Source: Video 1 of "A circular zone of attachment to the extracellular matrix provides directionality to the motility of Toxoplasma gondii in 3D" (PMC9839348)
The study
The authors film Toxoplasma gondii tachyzoites, single-celled parasites that move without cilia or flagella, inside three-dimensional gels. They ask what forces the parasites exert on the surrounding matrix as they move, and which parasite proteins are involved.

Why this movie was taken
It is part of a first, simple test for forces on the matrix, using beads as position markers in the gel. Parasites expressing tdTomato (red) are embedded in Matrigel, an extracellular matrix gel, with Dragon Green-labeled fluorescent microspheres (green). No mutation or drug treatment is mentioned for this movie. Single panel, widefield fluorescence, maximum intensity projection in z; the methods table lists 41 slices 1 µm apart, with 60 stacks in 64 s (about 1 s per stack) for this type of experiment. The printed clock (h:min:s) runs from 0:01:03.369 to 0:01:16.302, so the clip is a short stretch. Scale bar 5 µm. The larger green patches are not explained in the paper.

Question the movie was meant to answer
Do the beads in the gel change position when a parasite moves near them, and if so, which beads, when and in what direction?

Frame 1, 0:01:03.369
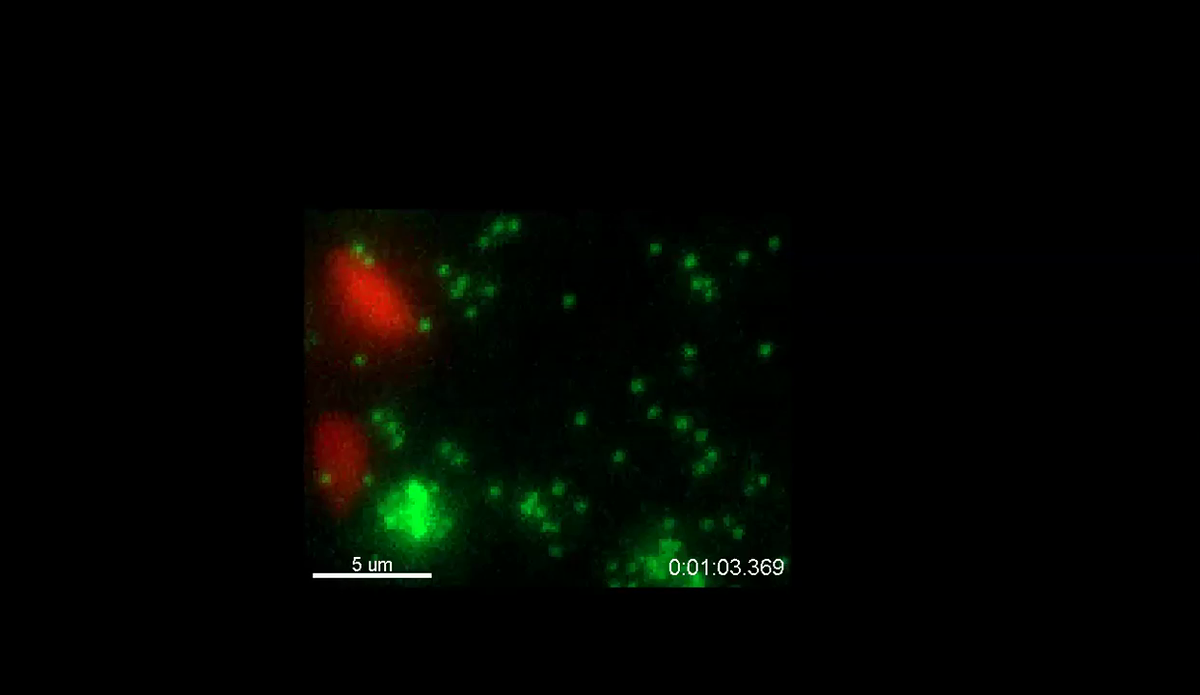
Two Toxoplasma tachyzoites, marked by cytosolic tdTomato, sit in Matrigel, a mesh of laminin and collagen IV that they must push or pull against to travel. From other work, a tachyzoite glides using a motor beneath its plasma membrane: myosin A acts on short actin filaments coupled to adhesins secreted at the apical end. As adhesins bound to the matrix are driven rearward, the cell moves forward, usually along a corkscrew path in 3D. The reaction force should load the gel, and the microspheres trapped in it report any local deformation: inward movement would suggest pulling, outward movement pushing.

The upper parasite is elongated, about 5 µm long in projection, with one bead against the end facing the open gel, a small group just beyond, and two at its opposite end. The lower one looks shorter, perhaps because it is tilted in depth, and has a row of beads beside it. Because depth is collapsed, apparent contact may not be real. Beads far from both cells can serve as a reference for drift. The larger bright patches are probably bead aggregates. One frame cannot show whether either parasite is moving, which end is apical, or whether the gel is already strained.

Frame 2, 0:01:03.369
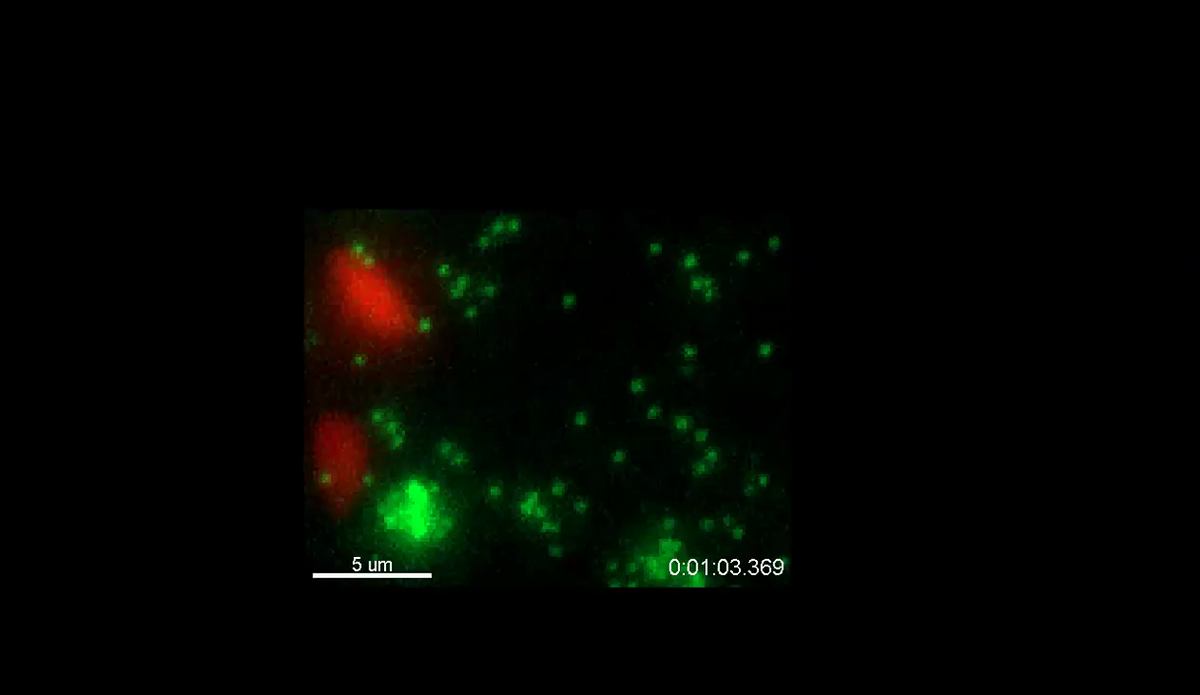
Neither the parasites nor the gel can be said to have done anything here, because the clock still reads 0:01:03.369: this is the same time point shown again. Both tachyzoites keep their outlines and every bead keeps its place, including the one at the end of the upper parasite and the row beside the lower one. That match does not show that the parasites are resting or that the matrix is free of load, since a cell pulling steadily on the gel would look identical in a repeated image. Whether the upper parasite's motor is engaged with the matrix remains open until the clock advances and the beads near it can be compared with the distant ones.

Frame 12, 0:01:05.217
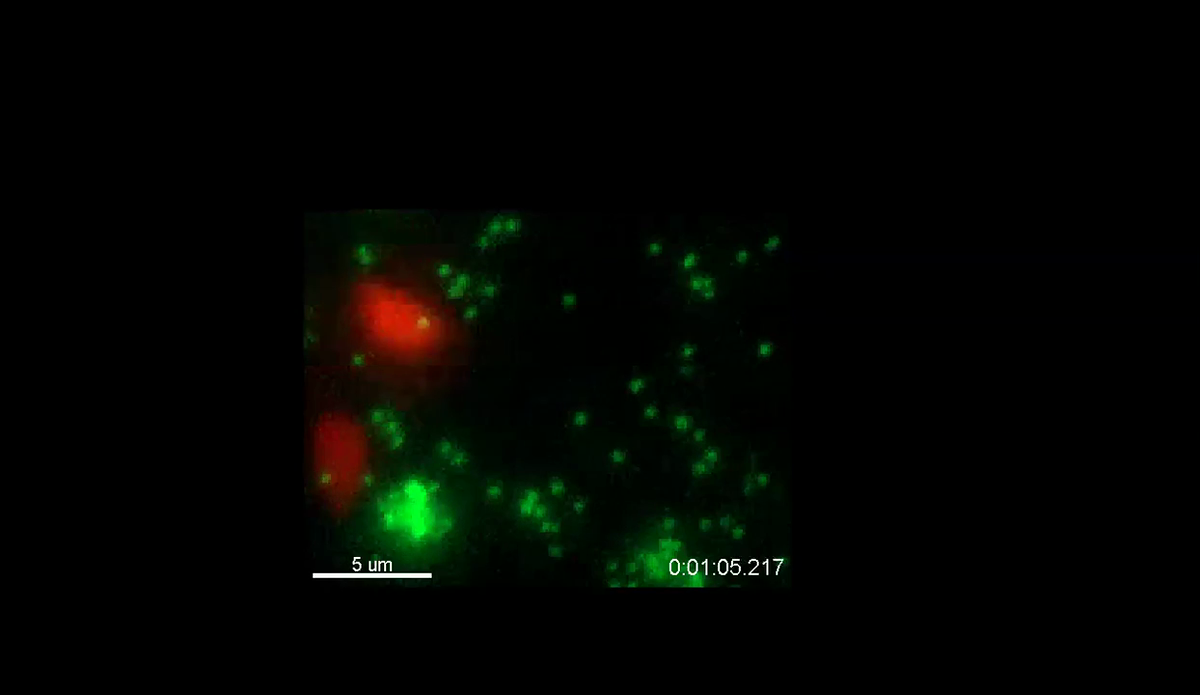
The upper tachyzoite is now gliding: its body travels about 1.5 µm in 1.85 s, led by the end facing open gel, which is therefore probably apical. The lower parasite stays put, so this is active movement rather than drift. The cell's long axis also swings and its outline becomes more compact, consistent with turning and tilting along a corkscrew path, though a projection cannot separate tilt from true shortening.

The matrix responds most clearly at the trailing end, where the two beads draw together by about 0.2 µm as the cell leaves them. The outer bead shifts toward the departing parasite while the inner one edges slightly back, so the pair as a whole moves forward by just under 0.2 µm. The rear may have tugged the gel, or the gel may be closing in as the body that held it apart withdraws. The bead at the front barely shifts while the cell advances over or under it, and its small displacement is no larger than the jitter of distant beads. Strong pulling or pushing of the gel ahead is not yet evident.

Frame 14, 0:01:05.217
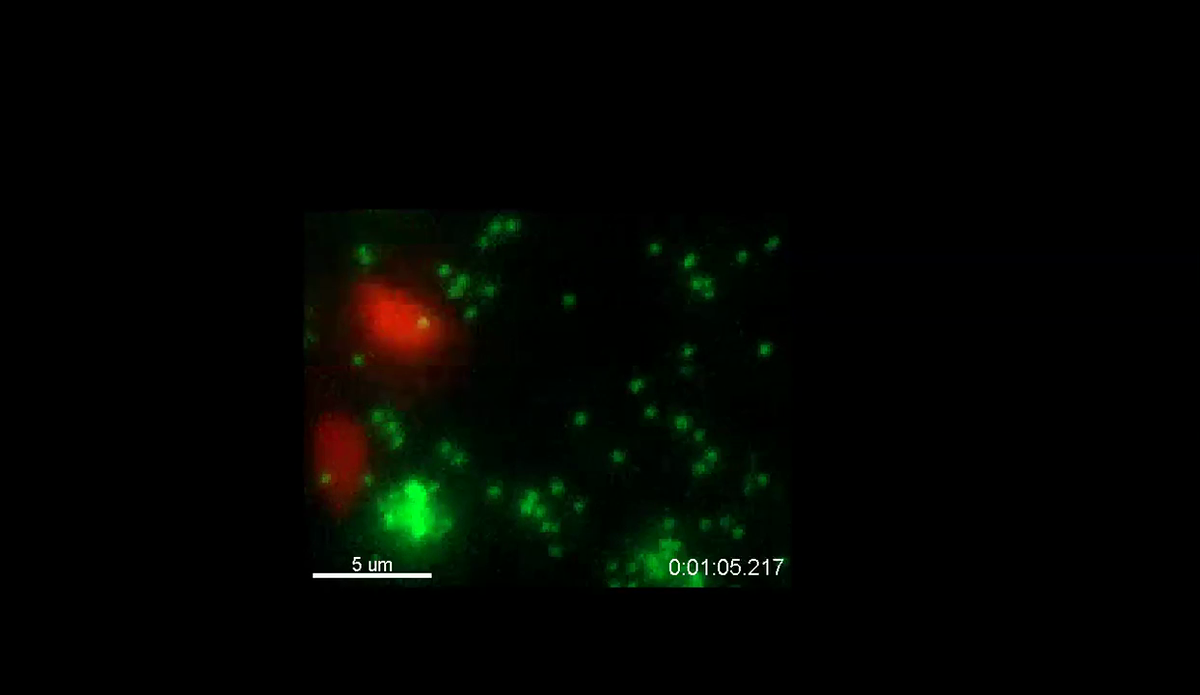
The gliding parasite and the gel around it show no further behaviour here, because the clock still reads 0:01:05.217 and this is the same time point repeated. The upper tachyzoite has therefore not paused: its unchanged position, and the unchanged bead overlying its leading half, say nothing about whether its motor is still driving adhesins rearward. Likewise, the beads behind it holding their places does not show that the matrix has settled into a new shape.

What remains open is whether the inward shift at the trailing end lasts. If those beads return as the cell moves on, the gel was probably strained elastically by the passing parasite; if they stay, the matrix has probably been rearranged or is still under load. The next time point should also show whether the small bead group ahead is drawn toward the advancing end or pushed away.

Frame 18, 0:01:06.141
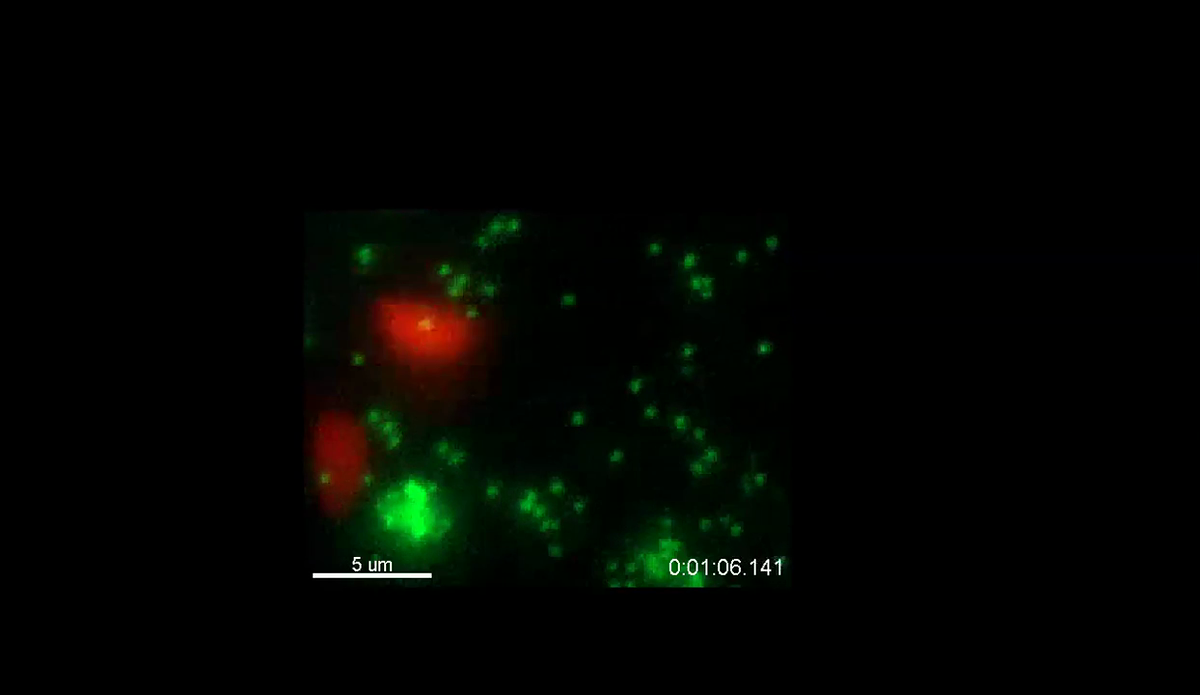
The upper tachyzoite keeps gliding, covering about 1.1 µm in 0.92 s, so it is at least as fast as before. Its long axis swings further as it goes, so the path is still curving, while the lower parasite stays put.

The bead that overlay its leading half is now nearer mid-body because the cell has passed it: the bead moves only about 0.15 µm forward, so it is not carried along and may lie above or below the parasite. The nearest bead of the group ahead now sits beside the leading margin almost unmoved, so the gel there shows no clear push or pull.

Behind the cell, the two beads hold their drawn-in positions, which argues against a quick elastic recoil but cannot separate rearranged matrix from sustained load. The row beside the lower parasite shifts about 0.15 µm opposite to travel. That could be a rearward reaction, but some beads several micrometres away shift similarly, so local drift or jitter remains possible.

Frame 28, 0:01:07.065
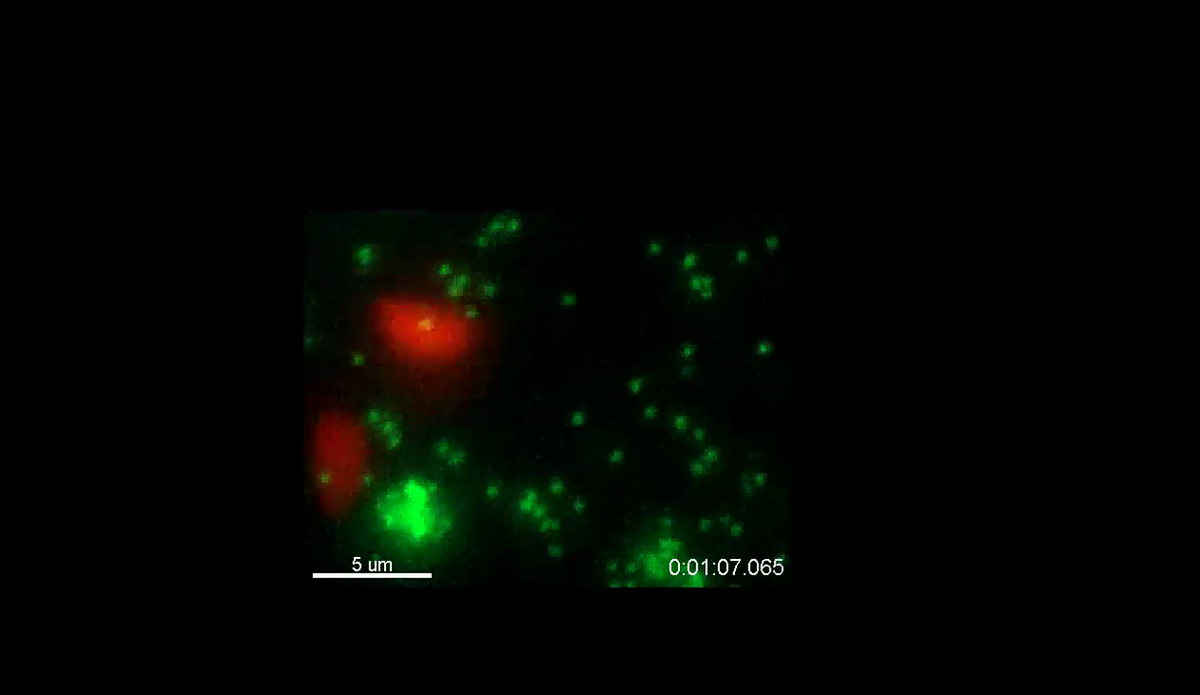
Neither the gliding tachyzoite nor the gel can be said to have paused here, although the clock has advanced 0.92 s. The parasite neither advances nor turns, but the stillness reaches far beyond it: the beads beside and behind it, those near the lower parasite and the most distant ones all keep their places, and even the small position scatter seen in the previous steps is missing. A motor that lost its grip on the matrix would stop the cell without stopping this jitter in distant gel. The same stack has therefore probably been shown again under a new clock time.

Tachyzoites do slow and sometimes pause in Matrigel in other work (PMC3906025), so a brief halt is not excluded, but this image gives no independent evidence for one. For the same reason, the two beads behind the cell remaining drawn in does not show that the gel stays strained, and the row beside the lower parasite not returning does not show lasting displacement. If the stacks simply lag the clock, the next distinct image should show an ordinary step of about 1 µm; a lost stack would give about double that.

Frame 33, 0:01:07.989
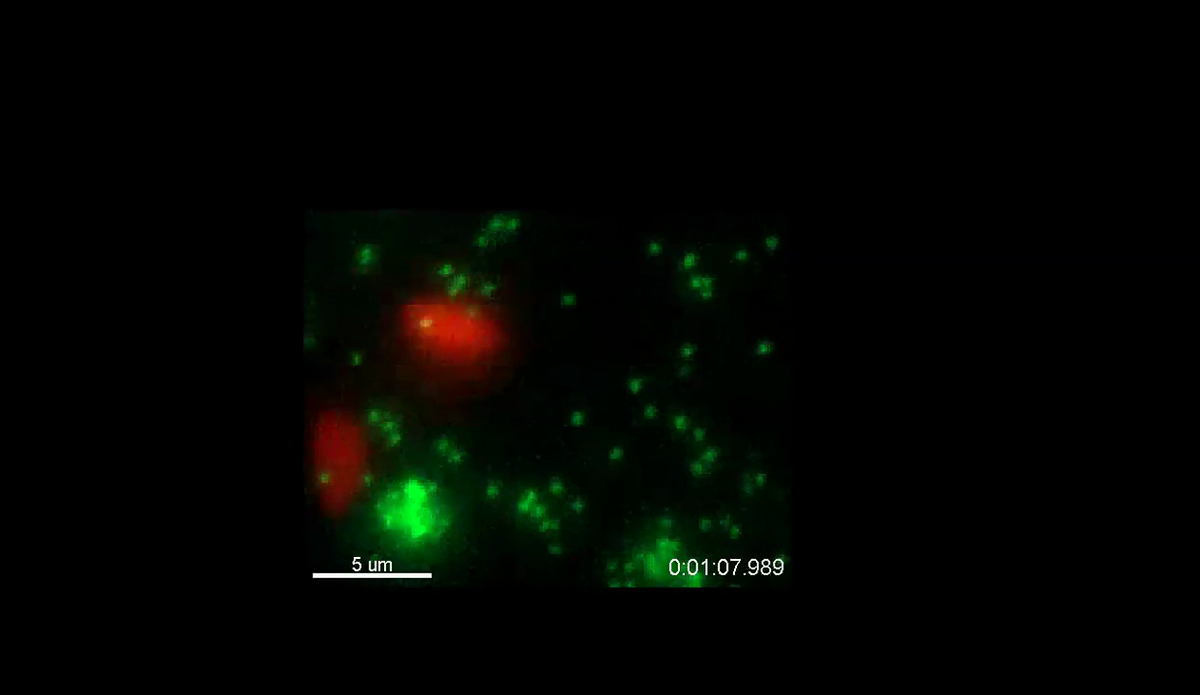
The upper tachyzoite keeps gliding, advancing about 1.1 µm from its last distinct position with its leading end still toward open gel. This is an ordinary step, not a double one, so the still image before it was most likely a repeat shown by a clock running ahead of the stacks, with no stop and restart of the motor needed to explain it. Its axis barely swings this time, so this stretch is nearly straight in projection. In other work in Matrigel, tachyzoite paths straighten as the cells accelerate and curve more as they slow (PMC3906025).

The parasite slides past its neighbouring beads rather than carrying them. The bead that lay mid-body is now near the trailing end, and the one at the leading margin now overlaps the body's flank, each within about 0.1 µm of its former place. The group alongside and the two beads behind shift no more than that, so this step causes no clear pull, push or recoil. Forces may still be present, but too small, too brief or too depth-directed to register here.

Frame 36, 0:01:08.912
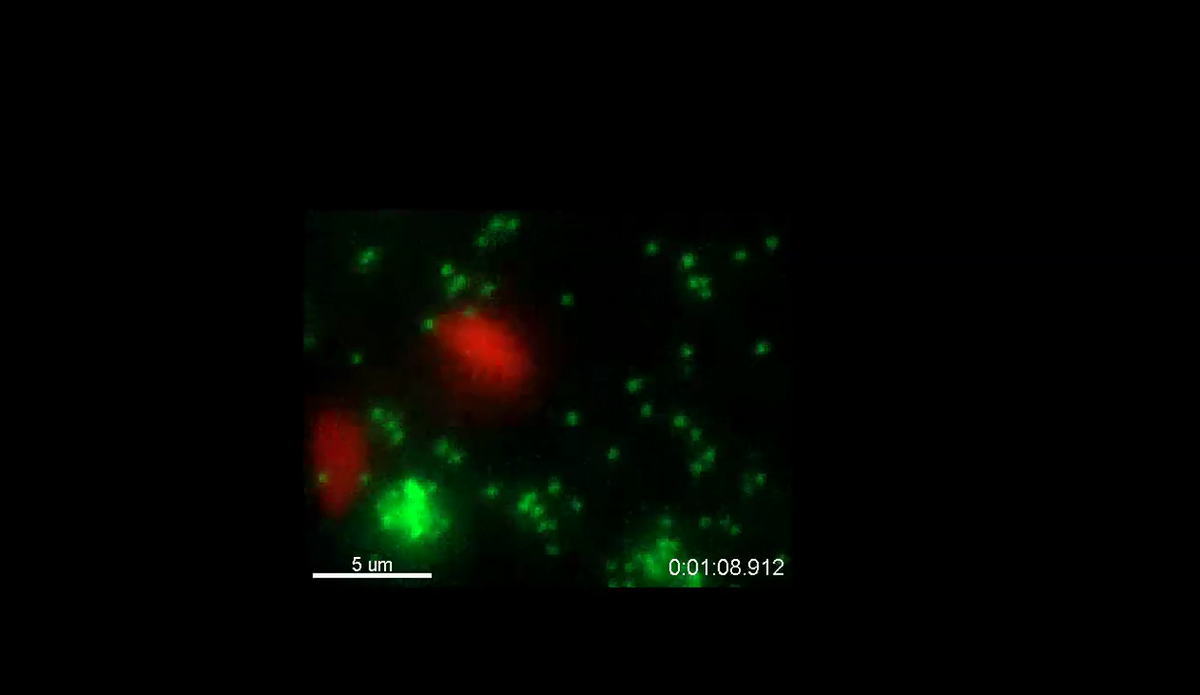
The upper tachyzoite surges forward about 1.6 µm in 0.92 s, its largest step so far, and its axis swings by about 20° after the nearly straight stretch. Curved travel resumes, as expected for a corkscrew path. The bead that lay near its trailing end now sits just behind it, so the cell has almost cleared that site.

The matrix now gives its best hint of being pulled inward. The nearest bead diagonally ahead, roughly 2.7 µm from the cell's margin, moves about 0.2 µm back toward the cell, and two beads beyond it shift the same way by about 0.1 µm. Meanwhile the row beside the lower parasite and the bead at the rear move about 0.15 µm toward the cell from behind. These opposing directions argue against uniform drift, and the largest shifts exceed the scatter of distant beads, about 0.06 µm in this step. Adhesins coupled to the myosin motor are probably drawing in the surrounding fibres, although one step cannot yet show a sustained pull. The lower parasite stays put.

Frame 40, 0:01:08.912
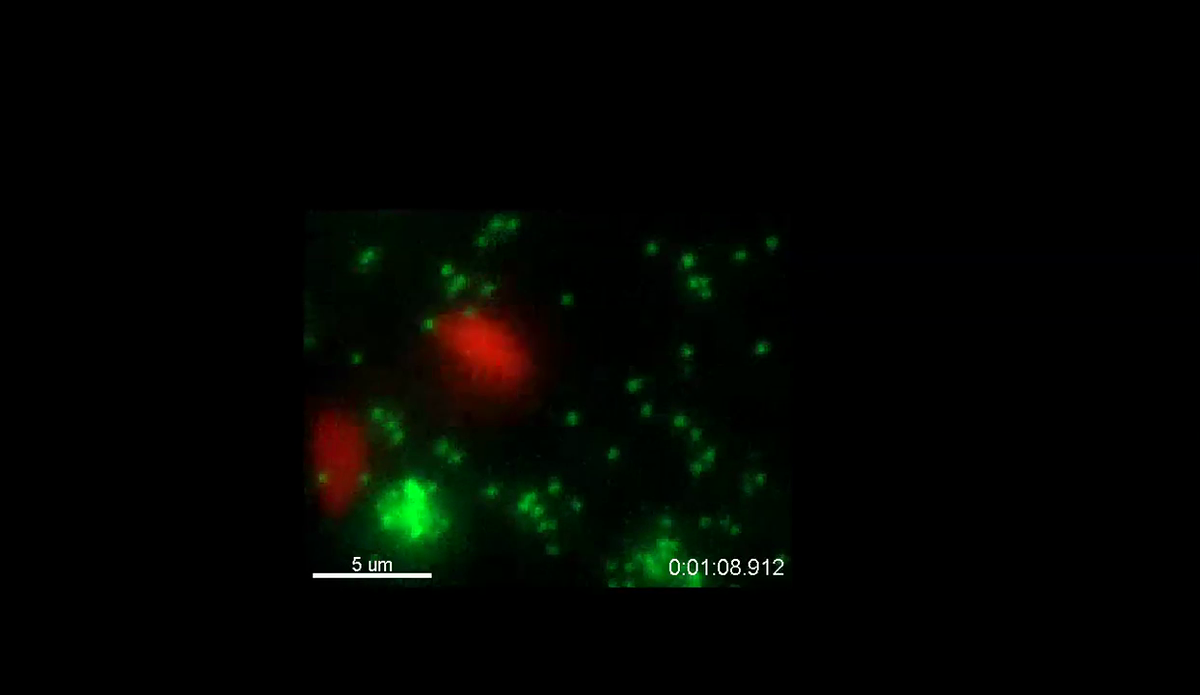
The gliding tachyzoite and the surrounding gel show no new behaviour, because the clock still reads 0:01:08.912 and this is the same time point held. The parasite has not stopped, and the drawn-in bead diagonally ahead keeping its place does not mean that the fibres there are under steady tension.

The repeat also adds no support for the inward pull suggested in my last note, which still rests on a single step. The next time point is the test. If adhesins are hauling in matrix near the cell, beads ahead should move further toward the parasite, then relax or trail behind once it passes and lets go. If the shift was jitter, they should wander back without regard to where the parasite is.

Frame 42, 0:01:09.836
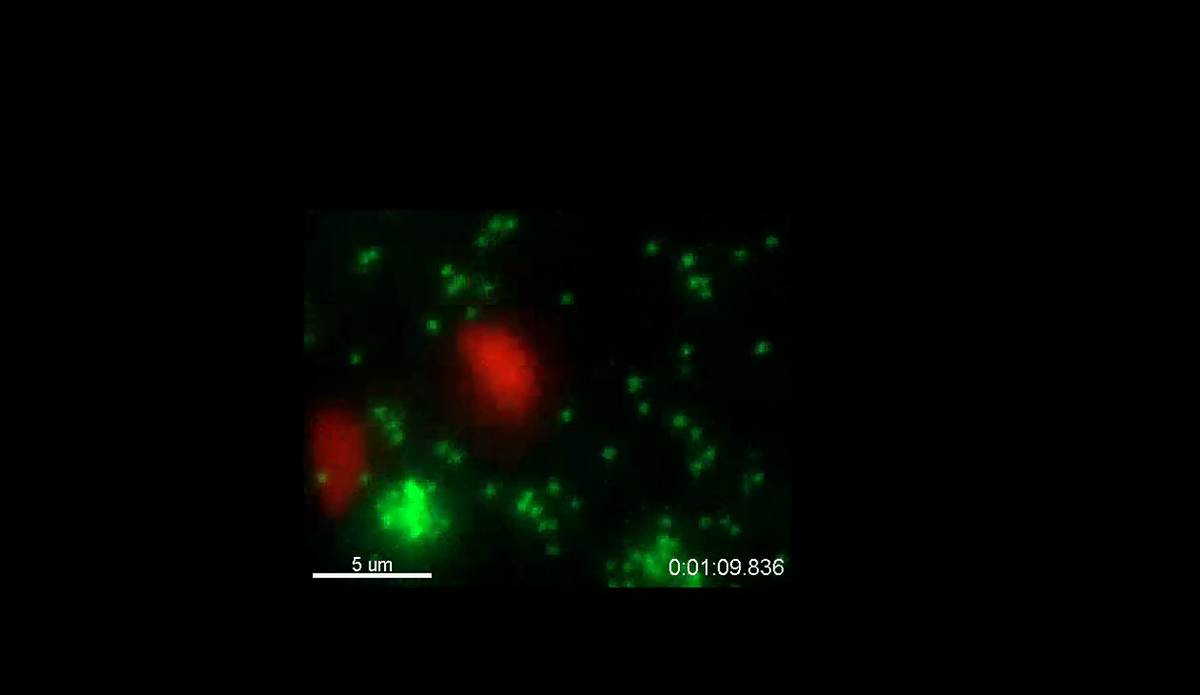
The gliding tachyzoite now appears to be pulling on the gel as it turns. The cell advances about 1.1 µm in 0.92 s, somewhat less than in the previous step, while its long axis swings by about 20° closer to its new heading, consistent with another bend of a helical path.

The test I set favours traction over jitter: the bead diagonally ahead moves another 0.25 µm toward the parasite, about 0.45 µm over two steps, and its neighbour farther out follows by about 0.15 µm. The bead just behind also shifts almost 0.2 µm toward the departing cell, and the original trailing pair and one bead of the group alongside follow by about 0.1 µm, whereas distant beads scatter by only about 0.03 µm. Gel on opposite sides of the cell is therefore converging on it. Adhesins driven by the myosin motor are probably hauling in connected fibres, although gel closing into the vacated space could explain the beads behind. The response is uneven: other beads equally close to the cell barely move, perhaps because they lie at other depths or are poorly linked to the loaded fibres. The lower parasite stays put.

